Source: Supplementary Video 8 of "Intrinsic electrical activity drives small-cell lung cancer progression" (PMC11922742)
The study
The authors examine the electrical and calcium activity of human and mouse SCLC cells, their metabolism, and tumour progression, using cell lines, patient-derived xenografts and mouse models.

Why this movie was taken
It is part of looking at calcium in tumours that arose in the mouse's own lung, rather than in cultured lines. The mice are PRP130-Salsa6f (floxed Trp53, Rb1 and Rbl2, plus a Cre-dependent tdTomato-GCaMP6f reporter); tumours were induced with a CGRP-Cre adenovirus given into the trachea. Fresh 300 µm lung slices containing tumour were imaged live at 37 °C on a spinning disk confocal with a 30× objective; no drug or stimulus is mentioned for this movie. Magenta is tdTomato, marking the SCLC cells; cyan is GCaMP6f, brighter when calcium rises. Single panel, merged colours. One frame every 2 s; the printed clock (min:s) runs from 00:00 to 04:56. Scale bar 50 µm.

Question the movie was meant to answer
How does the calcium signal in the tumour cells behave over time in a fresh slice, and where in the field does it change, if at all?

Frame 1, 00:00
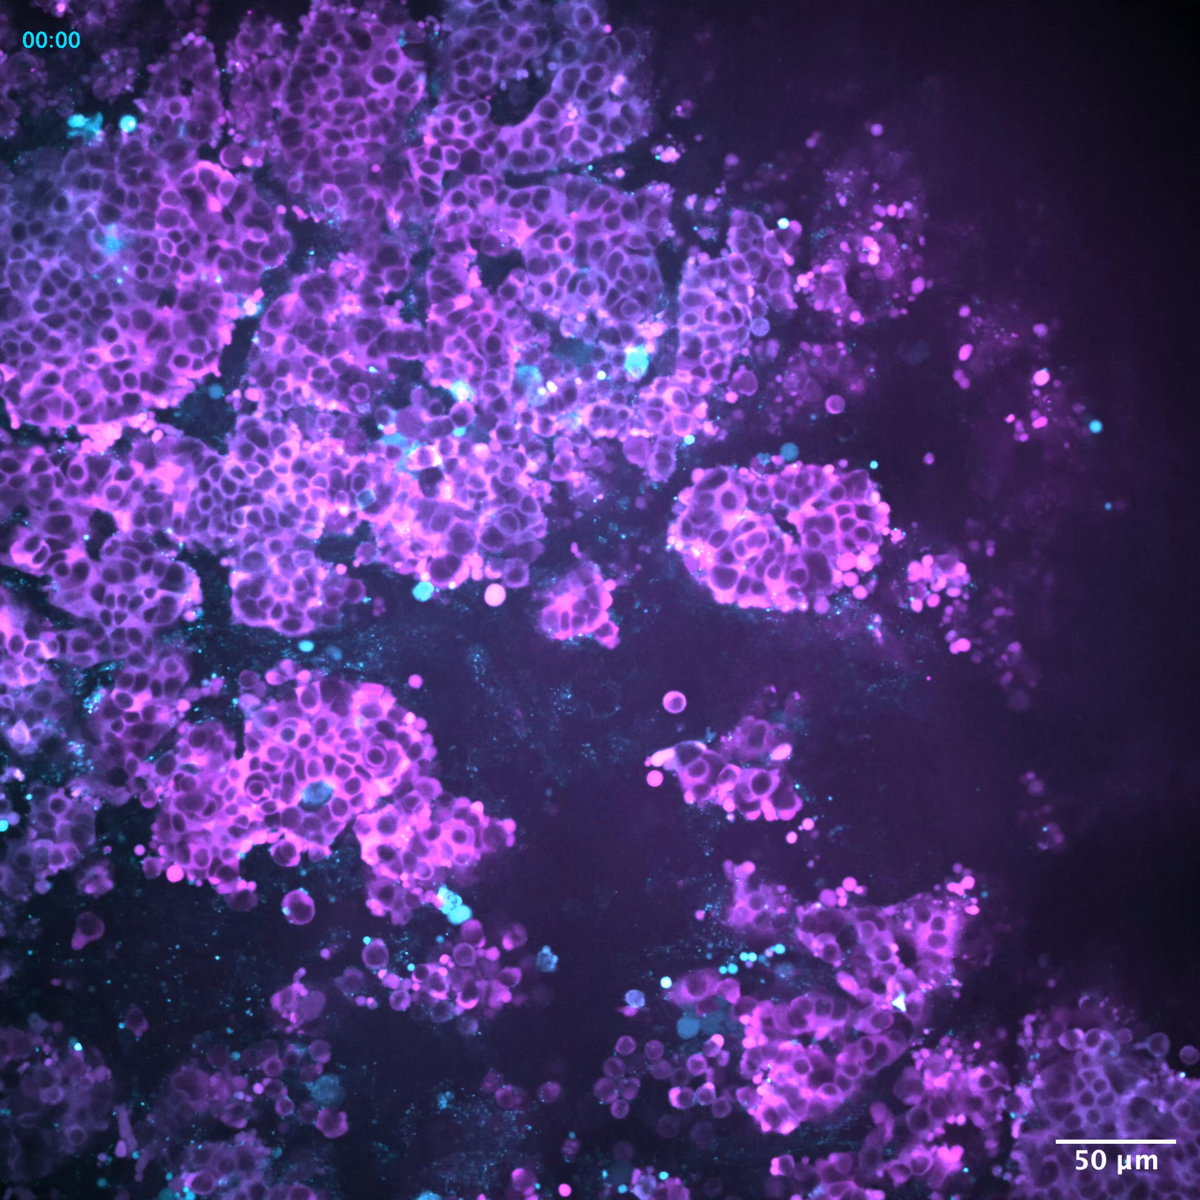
These are small-cell lung cancer cells still sitting in the mouse lung where they arose. CGRP-Cre targeted neuroendocrine airway cells, deleting Trp53, Rb1 and Rbl2 and switching on Salsa6f, a tdTomato-GCaMP6f fusion. Because both proteins are made together, tdTomato shows where the reporter is, and GCaMP6f relative to it reports cytosolic calcium. Neuroendocrine cells are known to be electrically excitable: depolarisation opens voltage-gated calcium channels, and stores can add more calcium. The movie asks whether tumour cells do this unprompted, and whether alone or together.

The cells form compact nests separated by reporter-poor gaps, probably stroma or airspace. Each has a thin rim of cytoplasm around a large dark nucleus, since the reporter is largely excluded from it, fitting the scant cytoplasm of SCLC. One round nest is arranged around a narrow central cleft, rosette-like. Most cells are tdTomato-dominated, consistent with low resting calcium, though some nests in the main mass carry relatively more GCaMP6f signal. A few scattered cells are GCaMP6f-bright; they could be mid-transient or calcium-overloaded and dying. Bright specks between nests lack tdTomato and may be autofluorescent macrophages or debris. Rounded, loose cells at nest edges probably reflect slicing damage. One frame cannot separate steady differences from activity.

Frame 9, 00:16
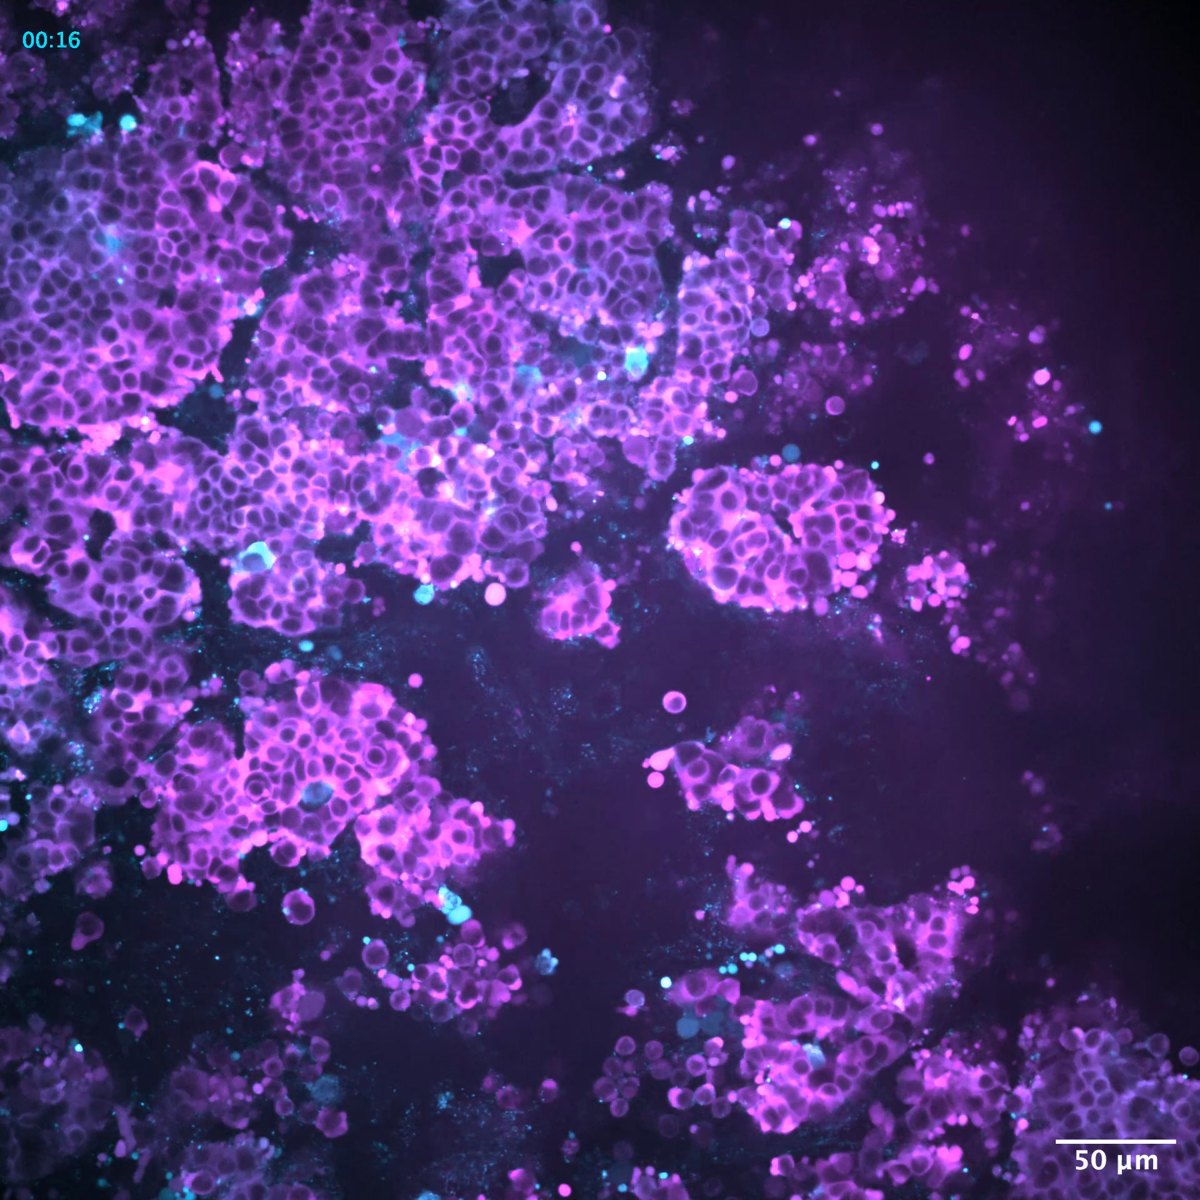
Individual tumour cells are firing calcium transients unprompted, and one has already been followed by tissue touching it. In a nest at the lower edge of the main mass, one cell is at baseline at 00:12 but strongly GCaMP6f-bright by 00:14, as a crescent of cytoplasm. The cytoplasm abutting it, still flat at 00:14, lights at 00:16. A round cell about 15 µm away also fires at 00:14 and has largely faded by 00:16. The nest's outline holds still, so this is calcium rather than movement.

Rises within one two-second step fit voltage-gated entry or store release; the movie cannot separate them. The lag between touching regions suggests that the signal passed to a neighbour, probably through a junction or a secreted messenger, although a slow wave inside one large cell is not excluded. Two small sites higher in the main mass also switch on at 00:14, which may be coincidence.

In the lower nests, a wedge-shaped cell bright at the start is fading but still raised, and another has brightened nearby. Most other bright bodies are unchanged, favouring sustained calcium overload or autofluorescence over transients.

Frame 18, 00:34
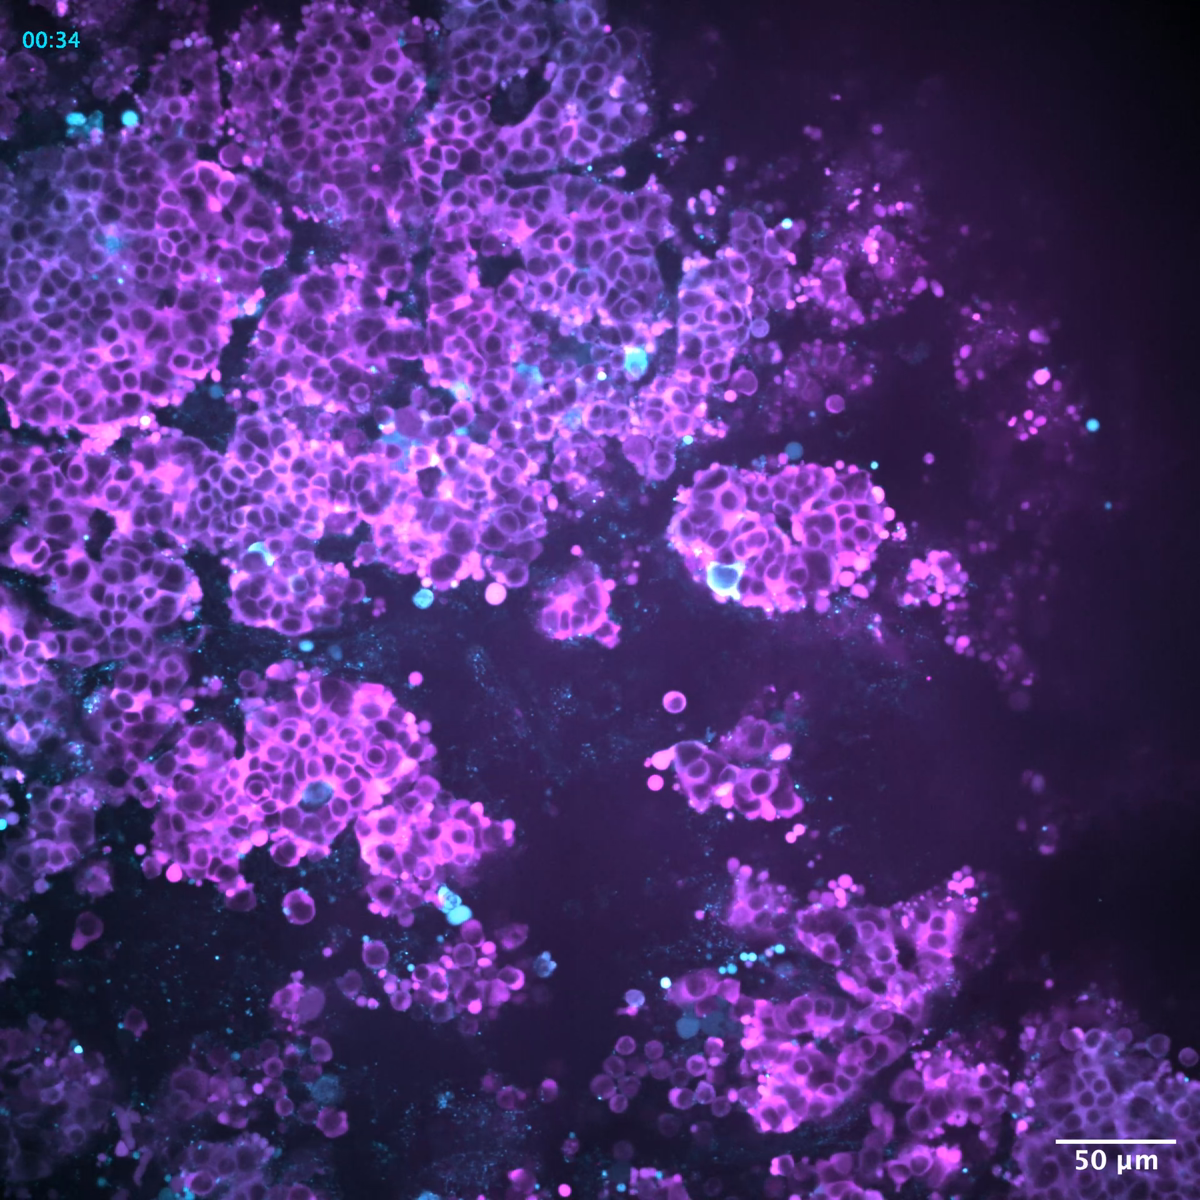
A single cell at the edge of the rosette-like nest is firing in two summed calcium pulses. It is near baseline at 00:16, GCaMP6f-bright from 00:18, sags only partway by 00:28 with more than half of its rise left, then climbs higher up to 00:34. The second pulse therefore starts before the first is cleared, probably from renewed voltage-gated entry or store release; at 2 s per frame, each could contain several action potentials. Its centre also brightens, from residual nuclear reporter or cytoplasm above and below the nucleus. The rosette's other cells do not follow it, but a cell on the nest's far side flashes separately at 00:22.

In the main mass, a third cell touching the crescent-shaped one lights weakly at 00:18-00:24, which supports short-range spread. The abutting region then clears by about 00:34, while the crescent still holds over half of its rise. The nearby round cell fires again at 00:32, so brief firing repeats in the same cell. The lower-nest cell that had brightened is back at baseline by 00:30 and a neighbour flashes at 00:22; one cell of the small detached nest flashes at 00:26. Firing is mostly asynchronous. GCaMP6f also dims slightly across the whole field while tdTomato holds, probably bleaching.

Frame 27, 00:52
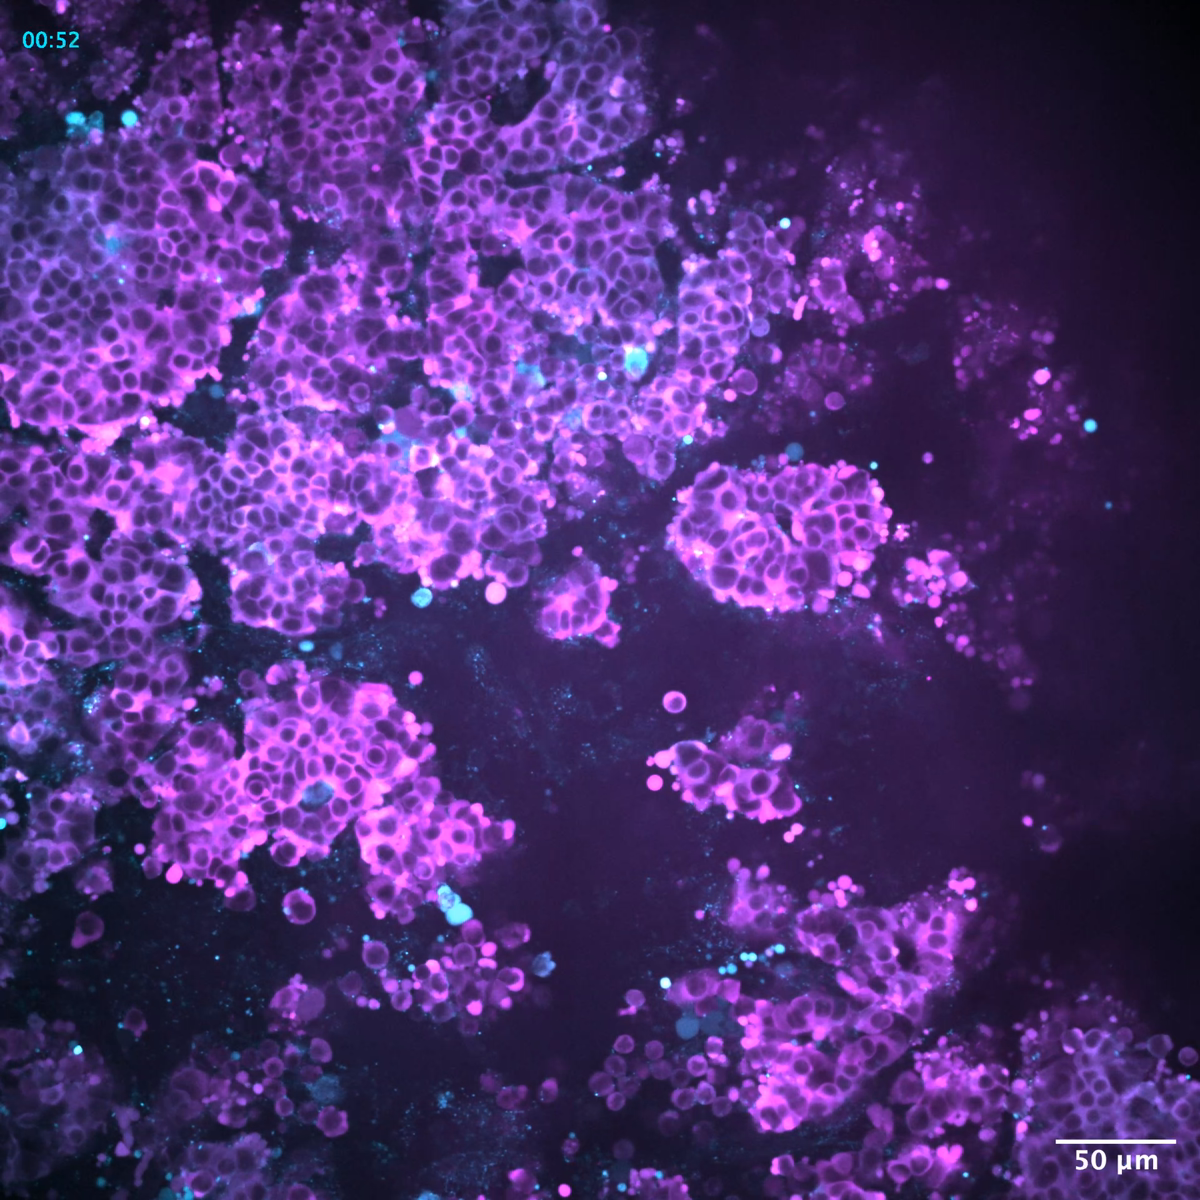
The rosette-edge cell has ended its calcium burst and gone quiet, so its activity is episodic rather than a steady rhythm. GCaMP6f stays high at 00:36, has mostly fallen by 00:40 and is near baseline by 00:44, with no further rise seen up to 00:52. The cell keeps its shape and tdTomato rim, which supports intact clearance, probably through plasma-membrane pumps and exchangers plus SERCA uptake into stores. GCaMP6f's own slow decay could stretch the apparent recovery. Its neighbours never take up the signal, so this burst did not visibly recruit the nest.

The crescent-shaped cell in the main mass clears much more slowly. It still holds over half of its rise at 00:34, brightens slightly again at 00:44, then drops to about a fifth of its peak by 00:52, so the event lasts more than half a minute. The small second rise suggests renewed entry or release during the decline as well as slower clearance.

The persistently bright cells, including one in the lower-left nest whose signal fills its centre, barely change. They more likely have sustained calcium elevation or autofluorescence than ongoing firing.

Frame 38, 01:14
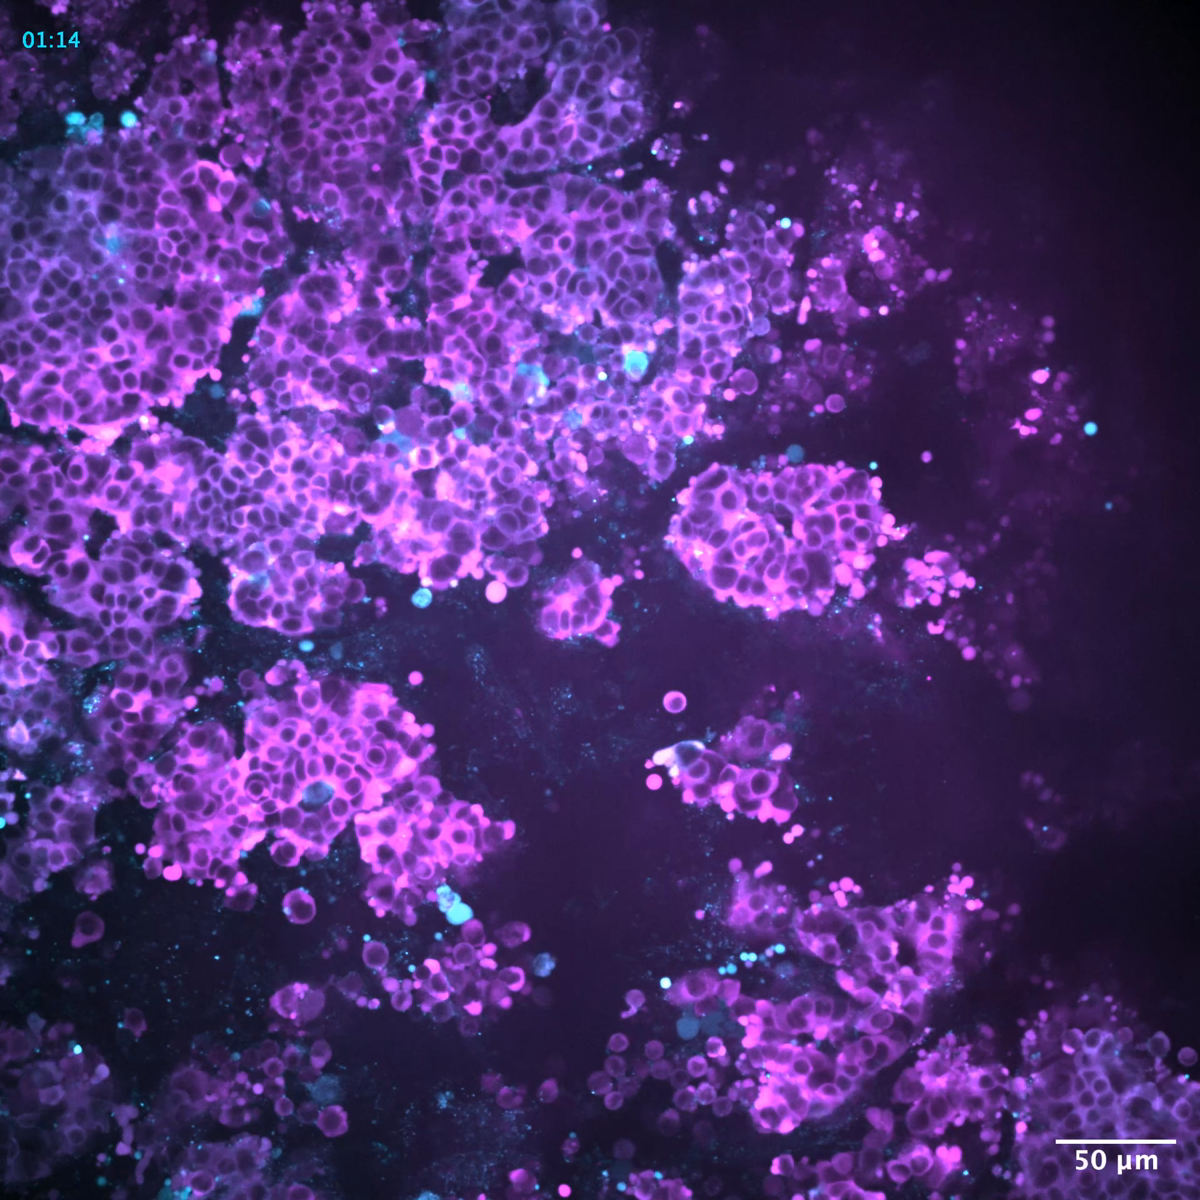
The end cell of the small detached nest is now firing strongly, so spontaneous activity is not confined to the main mass and the rosette. It is at baseline through 01:06, shows a hint of GCaMP6f at 01:10, is clearly bright at 01:12 and peaks at 01:14. The signal fills the cytoplasm capping its nucleus and the bulge at its outer end together. Its nestmates stay tdTomato-dominated, so the rise has not spread. The nest's isolation makes direct contact with the other firing cells unlikely as the trigger; an intrinsic burst of calcium entry or store release is more probable, though diffusible signals remain possible.

Briefer events came first. Around 00:54-00:58 several cells in the central part of the main mass lit, one as a thin cytoplasmic ring, and signal rose beside the rosette's cleft until about 01:02. At 01:08 the far-side rosette cell that flashed at 00:22 fired again for a few seconds, so this nest contains at least two independent repeaters or burst-firing cells besides the one at the cleft. At 01:14 a cell in the crescent's nest also lights.

In contrast, a cell at the upper margin of the main mass switches on at 01:10 and stays high, with its nuclear area filled.

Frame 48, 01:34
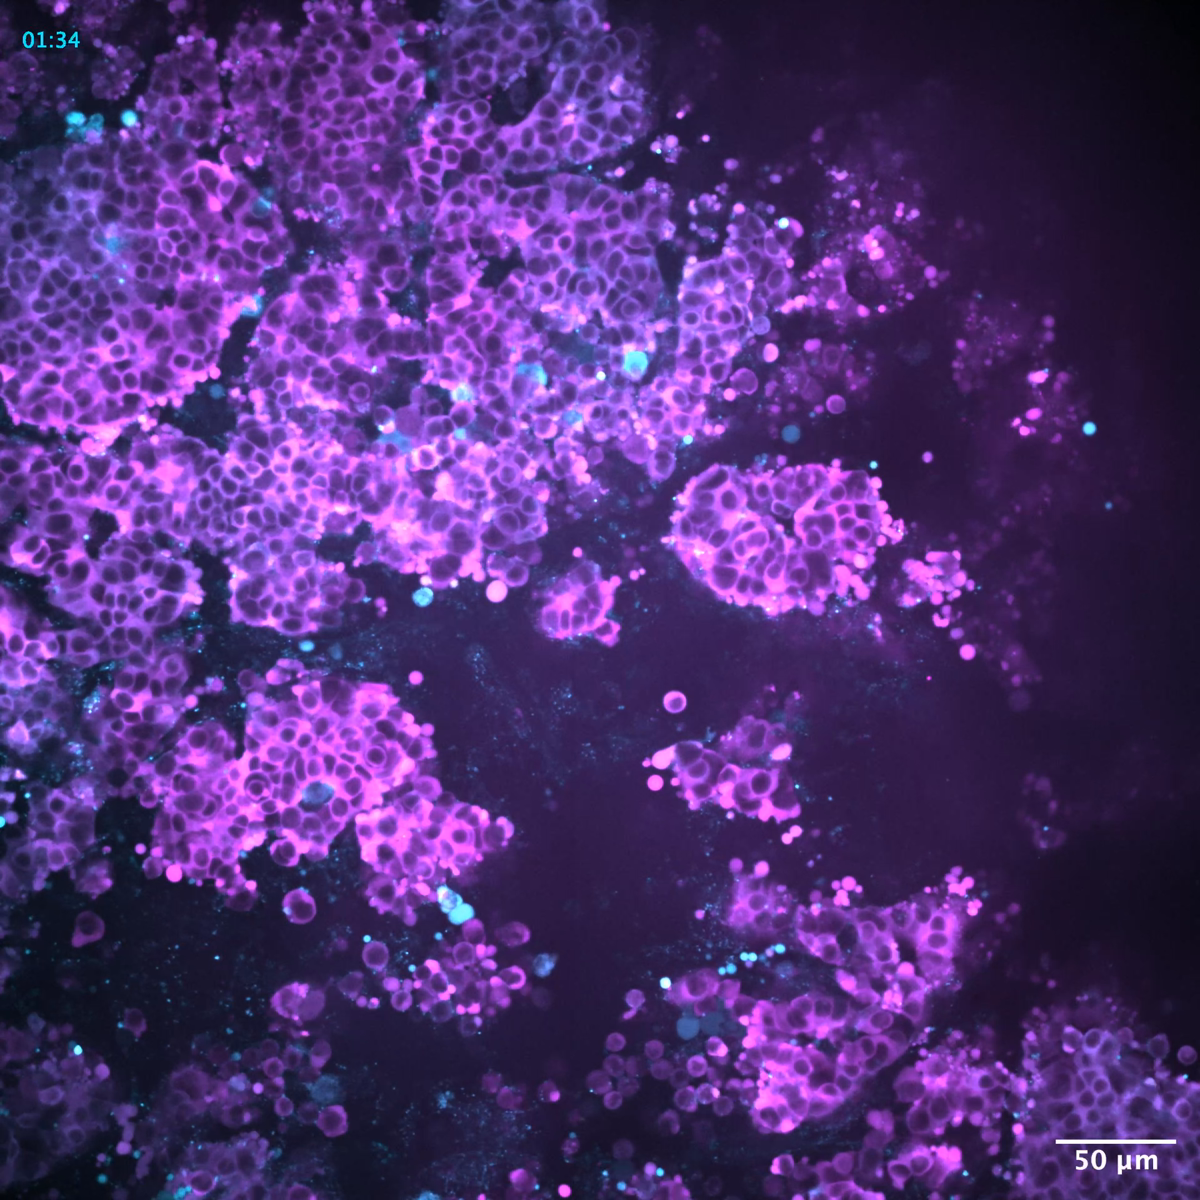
The firing cell in the detached nest clears its calcium while the rest of the tumour fires little. Its GCaMP6f signal is still raised at 01:18, about 40% of the rise remains at 01:20, and it is near baseline by about 01:26. The tdTomato-marked cytoplasm stays in place, so the cell survived the burst. Recovery within roughly twelve seconds suggests that entry or release stopped and that pumps and exchangers then restored low calcium. Its nestmates never brightened visibly during the decline, which argues against strong spread in this nest.

One clear new event appears at the upper border of the lower-left nest, where a cell lights at 01:28, peaks at 01:30 and has mostly faded by 01:34; a granule-rich area nearby flickers weakly a few seconds earlier. The rosette shows no transient, so activity is sparse but not absent. The cell at the upper margin of the main mass that switched on at 01:10 stays bright throughout, unlike the brief firers, which suggests prolonged entry or poor clearance in a possibly damaged cell.

The persistently bright bodies hold their signal. One dim, tdTomato-poor body above the rosette drifts by several micrometres without changing brightness, so it is probably a loose cell or debris rather than an active nest member.

